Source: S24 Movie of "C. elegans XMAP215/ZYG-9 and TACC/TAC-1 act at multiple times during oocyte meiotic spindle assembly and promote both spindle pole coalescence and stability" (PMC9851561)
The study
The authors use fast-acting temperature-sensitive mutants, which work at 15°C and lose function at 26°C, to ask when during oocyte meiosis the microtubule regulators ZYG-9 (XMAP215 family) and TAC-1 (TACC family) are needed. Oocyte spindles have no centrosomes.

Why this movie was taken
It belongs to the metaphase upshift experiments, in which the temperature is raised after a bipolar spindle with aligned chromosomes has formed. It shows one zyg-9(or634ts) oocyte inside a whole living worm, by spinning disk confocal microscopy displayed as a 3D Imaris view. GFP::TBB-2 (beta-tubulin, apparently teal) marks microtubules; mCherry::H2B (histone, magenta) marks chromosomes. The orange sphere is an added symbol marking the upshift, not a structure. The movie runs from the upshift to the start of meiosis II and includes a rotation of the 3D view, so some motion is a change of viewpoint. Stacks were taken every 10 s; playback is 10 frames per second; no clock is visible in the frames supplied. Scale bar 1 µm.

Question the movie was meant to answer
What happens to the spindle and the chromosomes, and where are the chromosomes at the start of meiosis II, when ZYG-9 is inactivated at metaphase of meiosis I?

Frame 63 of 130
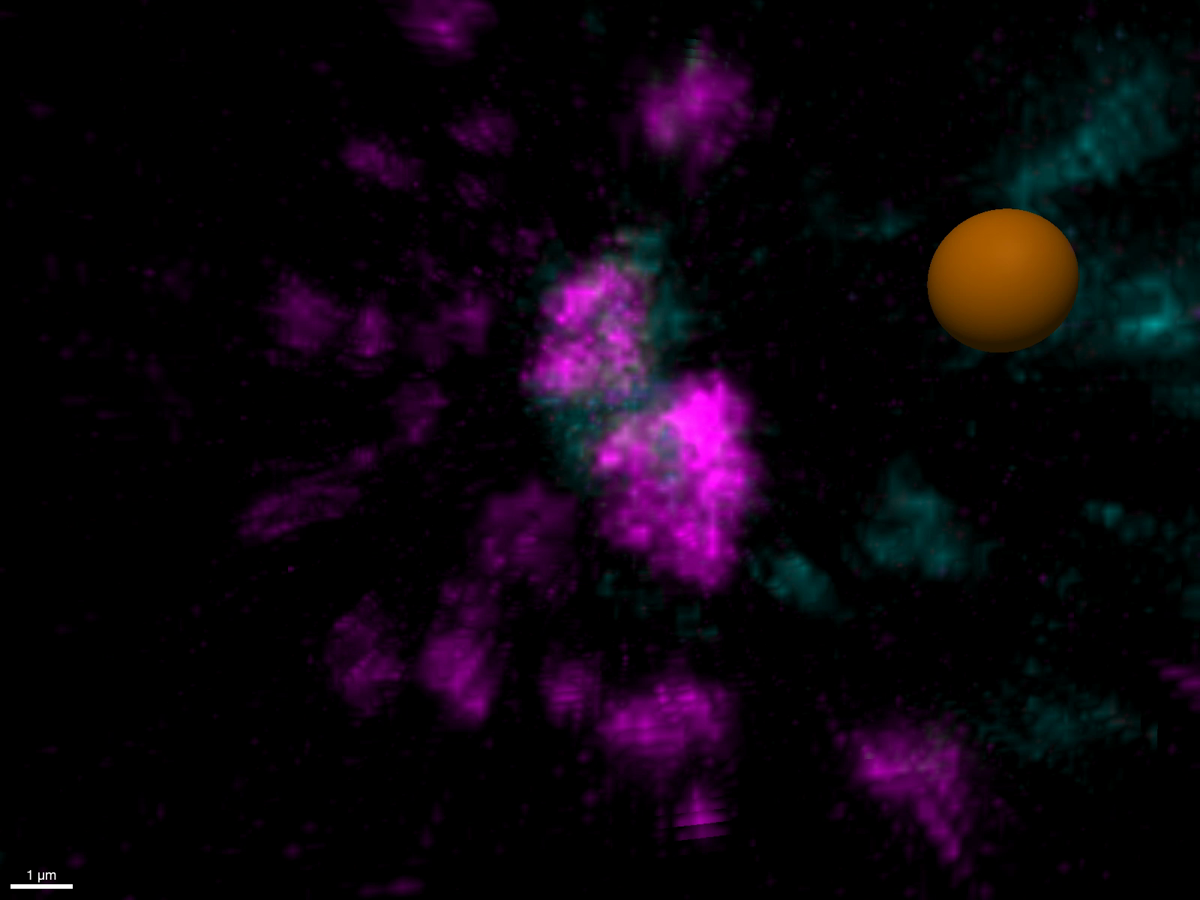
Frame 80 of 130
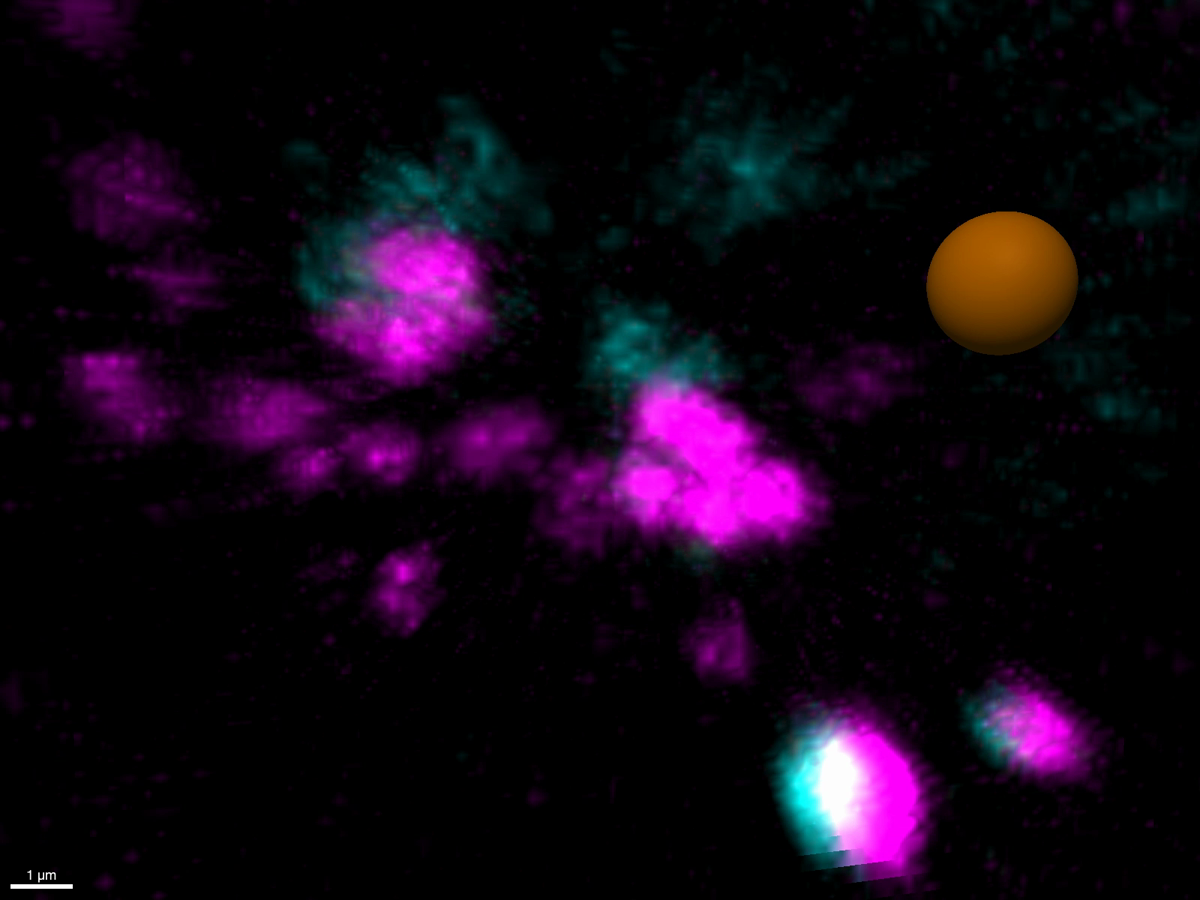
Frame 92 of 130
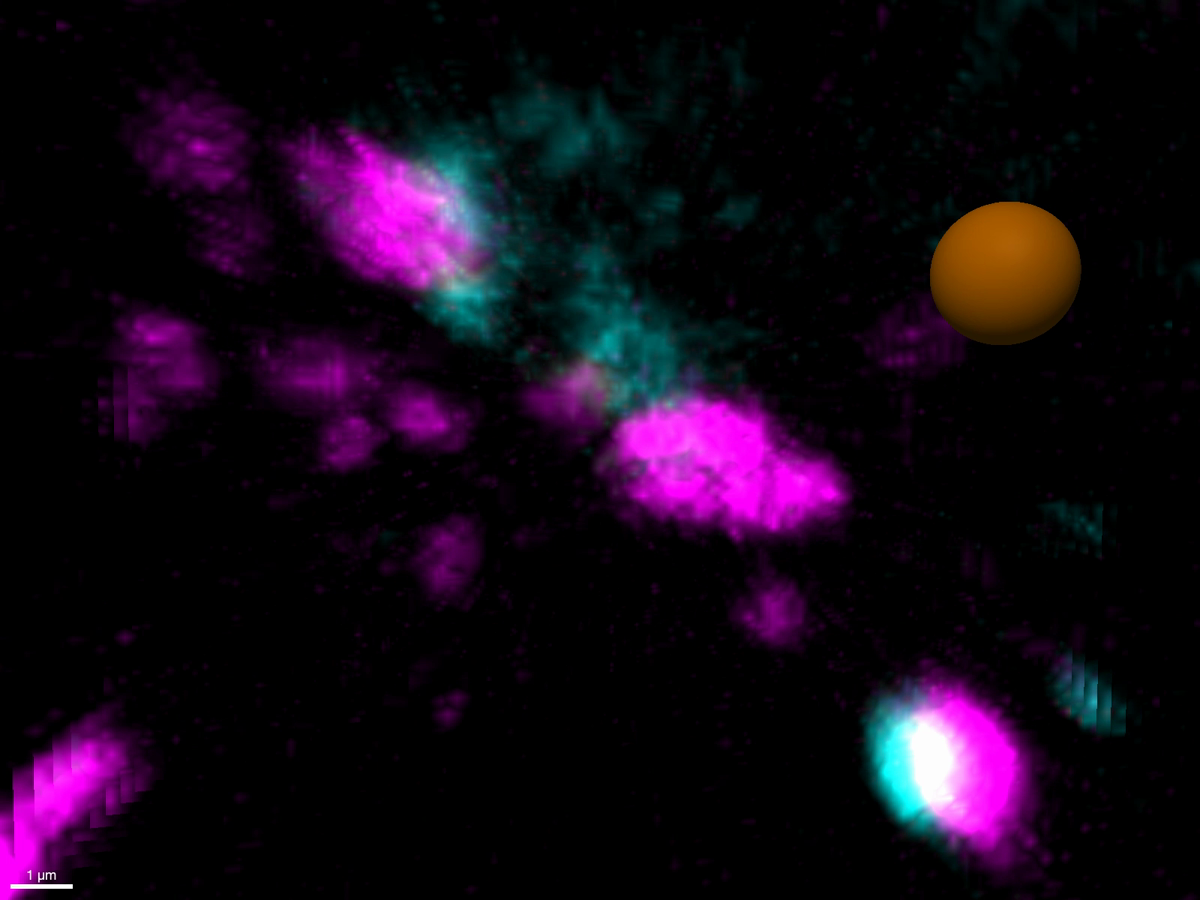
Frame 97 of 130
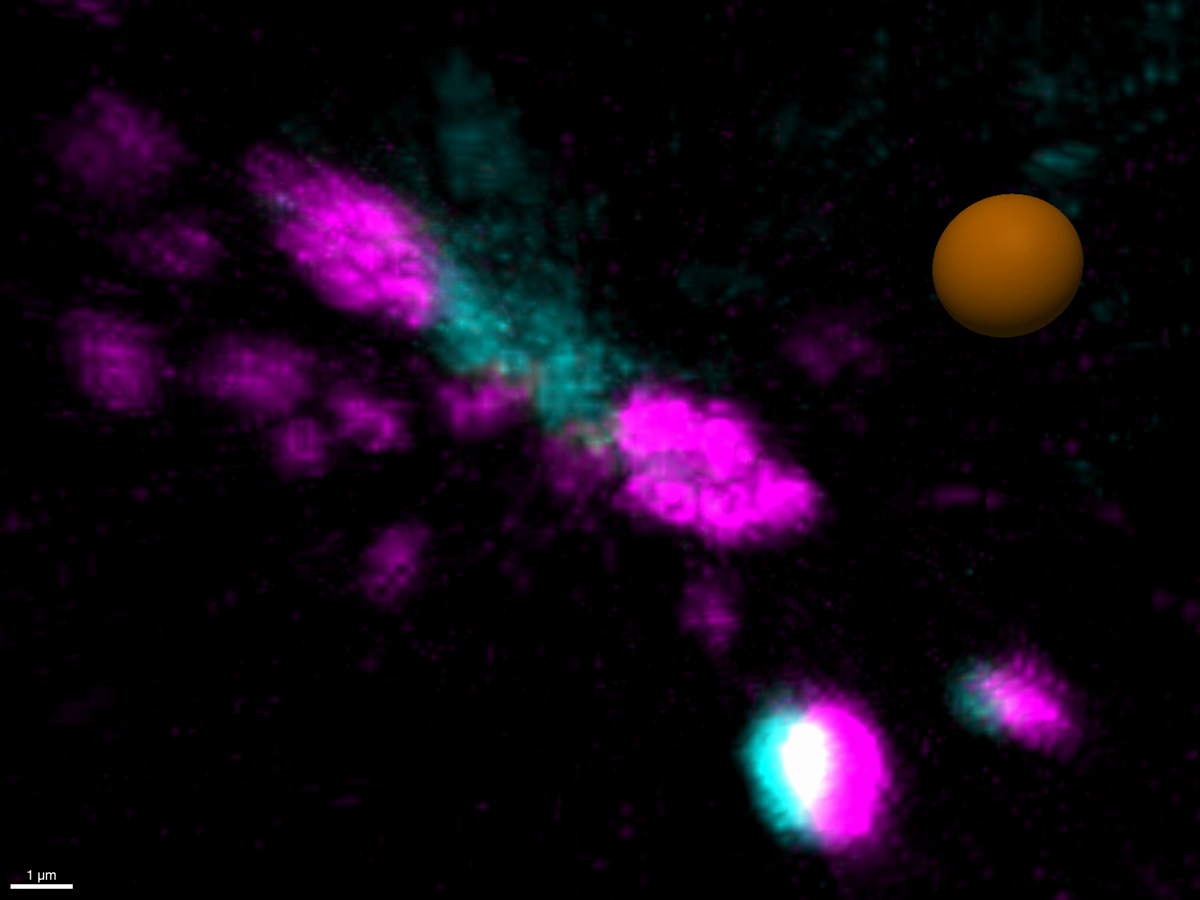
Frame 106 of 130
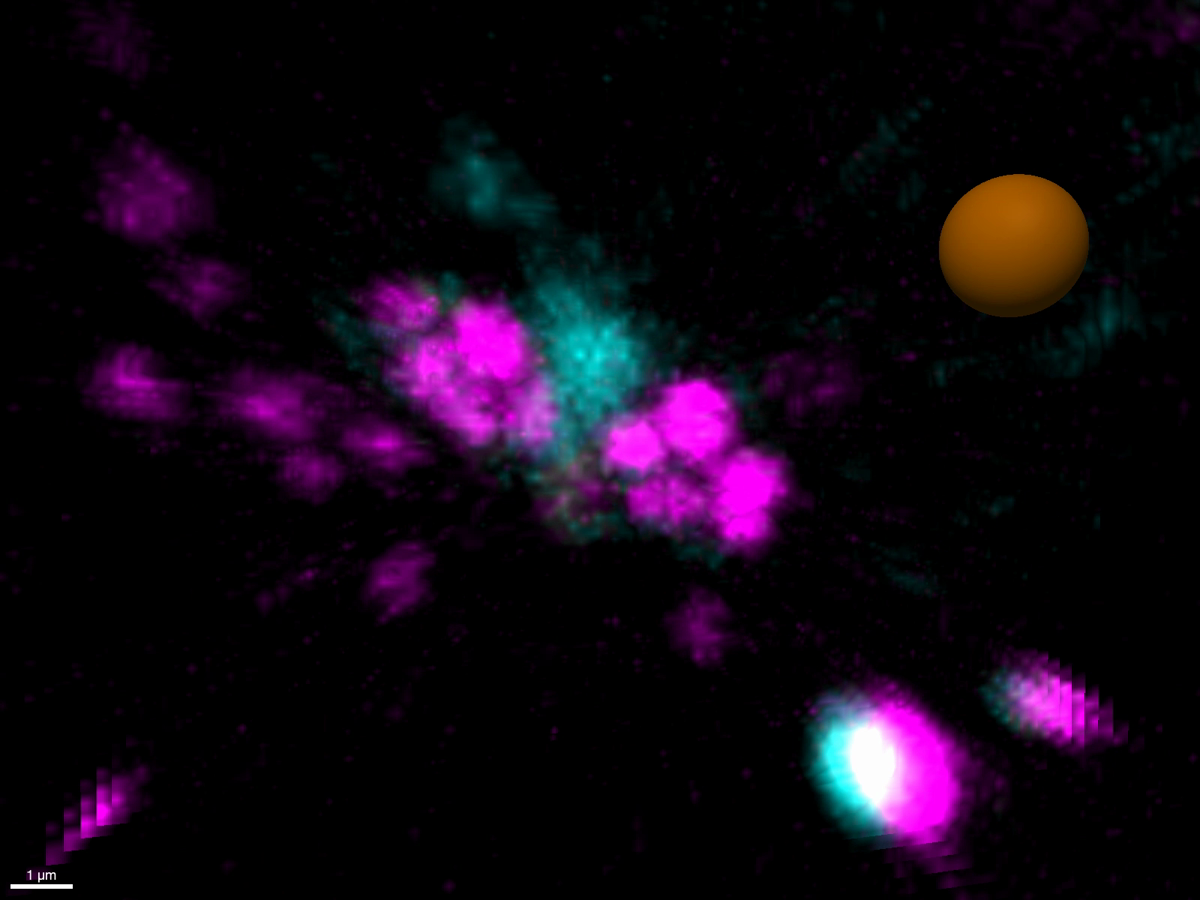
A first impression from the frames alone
Central microtubule array forms after separation instead of during it. Frames: when the masses first part only faint tubulin lies between them, and at about 5.5 µm much of the gap is nearly empty. Tubulin then appears on the two facing sides and meets as a continuous band at frames 96-97, when the distance has already plateaued. Knowledge: central microtubules are thought to drive oocyte chromosome separation, and per the notes control oocytes fill the gap from the start. Inference: ZYG-9 loss may delay assembly of the array, leaving another force to move the sets and weakening furrow guidance. Depth may still hide sparse microtubules.

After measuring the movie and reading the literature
Late tubulin band is probably the next spindle
In the one mutant worm egg filmed, faint microtubules lie between the two chromosome sets as they part, vanish when the sets are about 5-6 µm apart, and are followed a minute or two later by a brighter band as the sets move back together, which fits the start of the second meiotic spindle better than a delayed first one.

What could not be tested comes first: there is one oocyte, no central-spindle, pole or membrane marker, and no raw stack. The identity of the late band is therefore inferred.

The first reader saw little tubulin between the separating sets and then a late band, and inferred that ZYG-9 loss delays the central spindle. The band is real, but the order is incomplete. Tubulin lies between the sets from the start and dims through frames 50-72. A midzone box reads 47 at about 3 µm, 14 at about 5 µm, 2 at frames 80-83, then about 120 by frame 103. A wide corridor is also empty, while histone stays bright, so focus is an unlikely cause. The sets plateau at about 6.5-6.8 µm and return to about 4 µm as the band brightens.

Timing favours meiosis II. The authors' S11C figure appears to show this oocyte, and its 1420 s panel, labelled End of MI, matches frame 80. The band appears 110-150 s later. At 26°C the first printed multipolar meiosis II stage is at 110 s in the control and 110-250 s in 4 or634 oocytes, though these are pole-marker panels, not tubulin onsets. Both sets were retained, so growing second-division arrays would meet between them. Merging of retained sets into the second spindle is known after Ran-GEF depletion.

Evidence against must be stated. Only 1 of 2 control movies empties its midzone on a similar schedule, and at a larger distance; the other never empties. None of the 4 other measured movies shows refilling after a gap, although most stop too early. The delayed-array view is still disfavoured, because an earlier array existed and the late one grows as the sets approach.

The weaker lead is a thin first array. Up to about 4 µm the midzone-to-chromosome ratio overlaps controls; beyond 4.6 µm it is clearly lower (1.16 against 3.65 and 6.89). The tac-1 metaphase upshift movie also dims and empties, 1 of 4 movies measured. In S9, 3 of 3 controls and 3 of 3 or1984 oocytes show a tubulin bar at End of MI, while 0 of 3 or634 show a clear one, one probably being this oocyte. But another or634 oocyte in S11C does show tubulin, scales were set per oocyte, and several or634 panels are later in anaphase. Any claim stays with or634 metaphase upshifts.

Conclusion: observation partly right; delayed-array interpretation not supported; late band most likely meiosis II assembly (0.75). The paper prints parts of the sequence but, in what I read, does not discuss it.

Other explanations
(a) Delayed anaphase I central spindle caused by ZYG-9 loss (first reader), 0.07. For: axial band joining facing sides. Against: an earlier midzone existed; the band follows the printed End of MI; the sets approach as it grows.
(b) Thin, early-lost first central spindle as a true mutant effect, compatible with the main reading, 0.35. For: beyond 4.6 µm the midzone/on-chromosome ratio is 1.16 here against 3.65 and 6.89 in the two controls, and 0.08 against 4.12 and 4.95 at 5.2-6.0 µm. In S9 Fig, End of MI panels show a tubulin bar between the sets in 3 of 3 controls and 3 of 3 or1984, but no clear bar in 0 of 3 or634 is filled (row 1, upshift 630 s, is probably this same oocyte) and tac-1 is weak or mixed; S11G is another thin or634. Against: S11C row 1 or634 has tubulin between the sets; S5 or634 is bright early; at 2.5-3.3 µm the ratio here (1.87) is not below controls (1.43, 1.46); scales were set per oocyte, and or634 panels are taken 240-340 s after the Anaphase panel against 190, 190 and 340 s in controls.
(c) Depth or focus hides a continuous array, 0.07. Against: bright H2B.
(d) Rotation alters projected distance at f66-80 and may make part of the rise to 6.5 µm; it does not empty a wide corridor.
(e) A furrow cuts the midzone then regresses, 0.15 as contributor; no membrane marker.

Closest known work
Nearest: PMC11042349 (opened). After Ran-GEF depletion, polar-body-bound chromosomes merge into the metaphase II spindle in 5/16 (1/10 without auxin, not significantly different); free tubulin spreads at anaphase I and re-accumulates at metaphase II. Same: extrusion failure, returning sets. Differs: other protein; no gap-tubulin time course in the passages read. Left as new: only the order fill, empty, refill and return in one zyg-9 oocyte.
PMC5684144 (opened): ablating the central spindle stops separation in control oocytes; does not test ZYG-9.
PMC7571700 (opened): CLS-2 loss lowers spindle microtubules and extrusion fails; chromosomes do not segregate.
PMC9757581 (opened): acute ZYG-9 loss splits metaphase poles; anaphase midzone not tested in the passages read.

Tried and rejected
Off-axis bridge: ±2.5 µm corridor also empty. Loss of focus: H2B bright. Absolute comparison between movies: display scales differ and controls saturate, so a midzone/on-chromosome ratio was used; it is noisy when both values are low and underestimates saturated controls. My first version cited the corridor and dense tables under wrong call numbers and said the ratio was no lower than controls; that holds only up to about 4 µm and is corrected here. S4 not measured (three sets).

